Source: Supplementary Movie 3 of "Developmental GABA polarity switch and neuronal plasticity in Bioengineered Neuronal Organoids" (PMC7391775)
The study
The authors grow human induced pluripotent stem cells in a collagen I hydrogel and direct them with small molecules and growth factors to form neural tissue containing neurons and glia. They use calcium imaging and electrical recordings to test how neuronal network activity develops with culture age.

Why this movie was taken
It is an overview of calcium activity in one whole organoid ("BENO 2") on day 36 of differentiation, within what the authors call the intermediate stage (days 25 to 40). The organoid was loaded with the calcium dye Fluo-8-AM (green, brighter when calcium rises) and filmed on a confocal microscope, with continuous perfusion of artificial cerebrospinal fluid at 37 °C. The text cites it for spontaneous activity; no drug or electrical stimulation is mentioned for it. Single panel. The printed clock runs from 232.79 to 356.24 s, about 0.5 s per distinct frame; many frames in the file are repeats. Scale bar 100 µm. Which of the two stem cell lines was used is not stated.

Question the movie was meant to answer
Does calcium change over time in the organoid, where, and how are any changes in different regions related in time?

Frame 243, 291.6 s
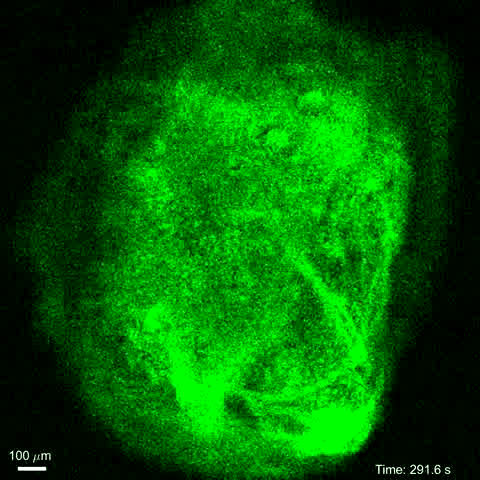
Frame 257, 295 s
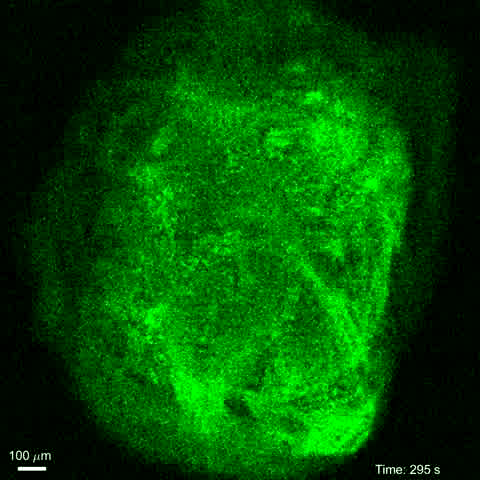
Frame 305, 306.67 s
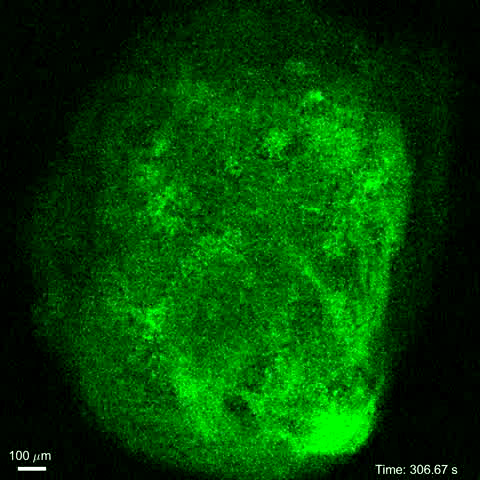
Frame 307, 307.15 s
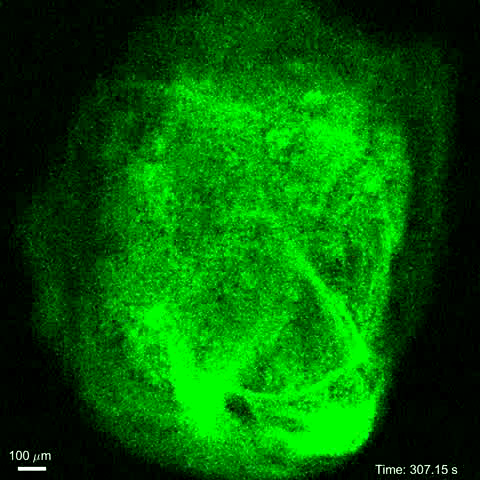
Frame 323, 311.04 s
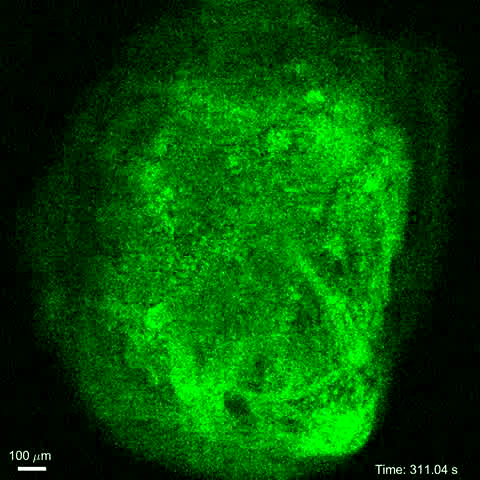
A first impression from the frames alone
A local corner cluster ignites before the network and the rest follows within about one frame. Seen: at 306.67 s the corner is saturated, while the lower gap mass at the same level has barely begun to rise and the rest is at baseline; by 307.15 s most of the tissue is active. A line scan of a simultaneous onset should have raised both masses at that level, so scan order does not explain the lead. A weaker corner lead appears at 271.19 s. Inference: the corner holds densely interconnected or pacemaker-like neurons that start bursts. The site may also be conditional, since the second burst shows both near masses rising together and the first and fourth onsets could not test it. The corner might lead clearly only when the rest of the network is most fatigued or most rested, so that recruitment takes longer.

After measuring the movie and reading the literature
One corner fires just before its neighbour
In a lab-grown piece of human neural tissue, one corner lights up a few hundredths of a second before a neighbouring region in two of six calcium bursts (only three of the six could be tested), much as known burst-starting zones do in other neuron cultures.

Whether the corner starts these bursts cannot be tested from this file: that needs fast imaging of many bursts through the depth of the tissue, and local silencing. What can be tested is whether it is ahead of the neighbouring gap mass. It is, in two of three testable bursts out of six, one clearly and one weakly.

The microscope scans from top to bottom, so a burst beginning mid-scan lights only lower rows. Bursts 1 and 4 show this across the full width. The fair test is to compare left and right in the same rows. In burst 6 the corner had reached 0.72 of its rise and the gap mass 0.24; the difference far exceeds the largest of 73 null differences, 0.064. Saturation exaggerates it, but unsaturated pixels keep the order, 0.45 against 0.22, outside their null as well.

The other bursts are less kind. Burst 3 passes in all pixels (0.43 against 0.05) but not in unsaturated pixels alone, and burst 2 shows no lead beyond noise. Rows used as a clock give a lead of about 30-60 ms (inferred), not half a second. Fitted onset rows in burst 6 overlap, so part of the lead may be a steeper calcium rise rather than an earlier start.

Organoid BENO 1 has uneven onsets of the same kind. In four of four events across two movies an edge strand lights while other tissue in the same rows is still near baseline. The small Movie 1 spot that seemed to lead is not a valid case, because it is scanned later than the tissue it leads. Top-before-bottom order in Movie 2 appears in one of two events.

The corner could be the origin, a relay from outside the plane, or a faster responder. Calling it densely connected or pacemaker-like is untested. The fatigue idea rests on three bursts, two with similar intervals and different outcomes.

The source paper names hub neurons as initiators elsewhere and leaves initiation in its organoids to future work; the text passages, Figs 1 and 4-6 and Supplementary Figs 6 and 9 that I viewed give no spontaneous onset order. Local, alternating burst-starting zones near the boundary are established in two-dimensional cultures, as is local nucleation, and directed units are known in human organoids. What is left is a small new case of a known kind.

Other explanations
1. Line-scan artefact: explains the half-lit frames of bursts 1 and 4 and why only low rows are lit, but not a left-right difference in the same rows. Sole cause in burst 6: about 2%. It does reduce the apparent half-second lead to tens of ms.
2. Display saturation: shrinks burst 6 but does not remove it; burst 3 is left undecided by this control. Sole cause in burst 6: about 3%; in burst 3: about 10%.
3. Faster or stronger calcium rise in the corner with near-equal onset: supported by overlapping fitted onsets in burst 6 and the shared start in burst 2; less easy with the flat gap signal in burst 3. About 25%.
4. Relay from an origin outside the plane, or a smaller unresolved one: not excluded, about 35%.
5. Lead set by fatigue or rest: preceding intervals of about 6.8, 6.3 and 15.1 s gave none, about 35 ms and about 30-60 ms. Three bursts cannot test it; the two similar intervals differ in outcome.

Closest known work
Nearest: PMC6554329 (passages opened), rat cortical cultures on 1024-electrode arrays. Same: bursts start in local zones, often near the boundary, zones alternate, then the network is recruited. Differs: 2D, electrical, many bursts, origins mapped over the full network. Left as new here: only a same-kind local lead in one human 3D organoid, 2 of 3 testable bursts.
PMC3704913 (opened): locally nucleated calcium bursts at specific sites in 2D rat cultures.
PMC9338020 (passages opened): human organoid slices on dense arrays, sender and receiver units, burst onset within 100 ms; no whole-organoid origin map in the passages read.
PMC9705530 (passages opened): light-sheet mapping of 3D neural networks; no burst origin in the passages read.
PMC6739638 (passages opened): synchronized bursts in dissociated networks, not in their intact 3D organoids.
PMC7486410, PMC3704672: search summaries only.

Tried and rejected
Withdrawn after recheck: the Movie 1 spot as a repeated leader over the main mass, because scan order can explain it. Weakened: burst 3, whose unsaturated contrast is within its null range, and burst 2, which shows no lead beyond its null. Fitted onset rows in burst 6 overlap and do not by themselves show an earlier onset. The left band was too noisy in bursts 2 and 3. Lead against preceding interval: three bursts, not testable. Searches for burst origin in intact organoids returned no direct match; they cover titles and abstracts of open papers only.

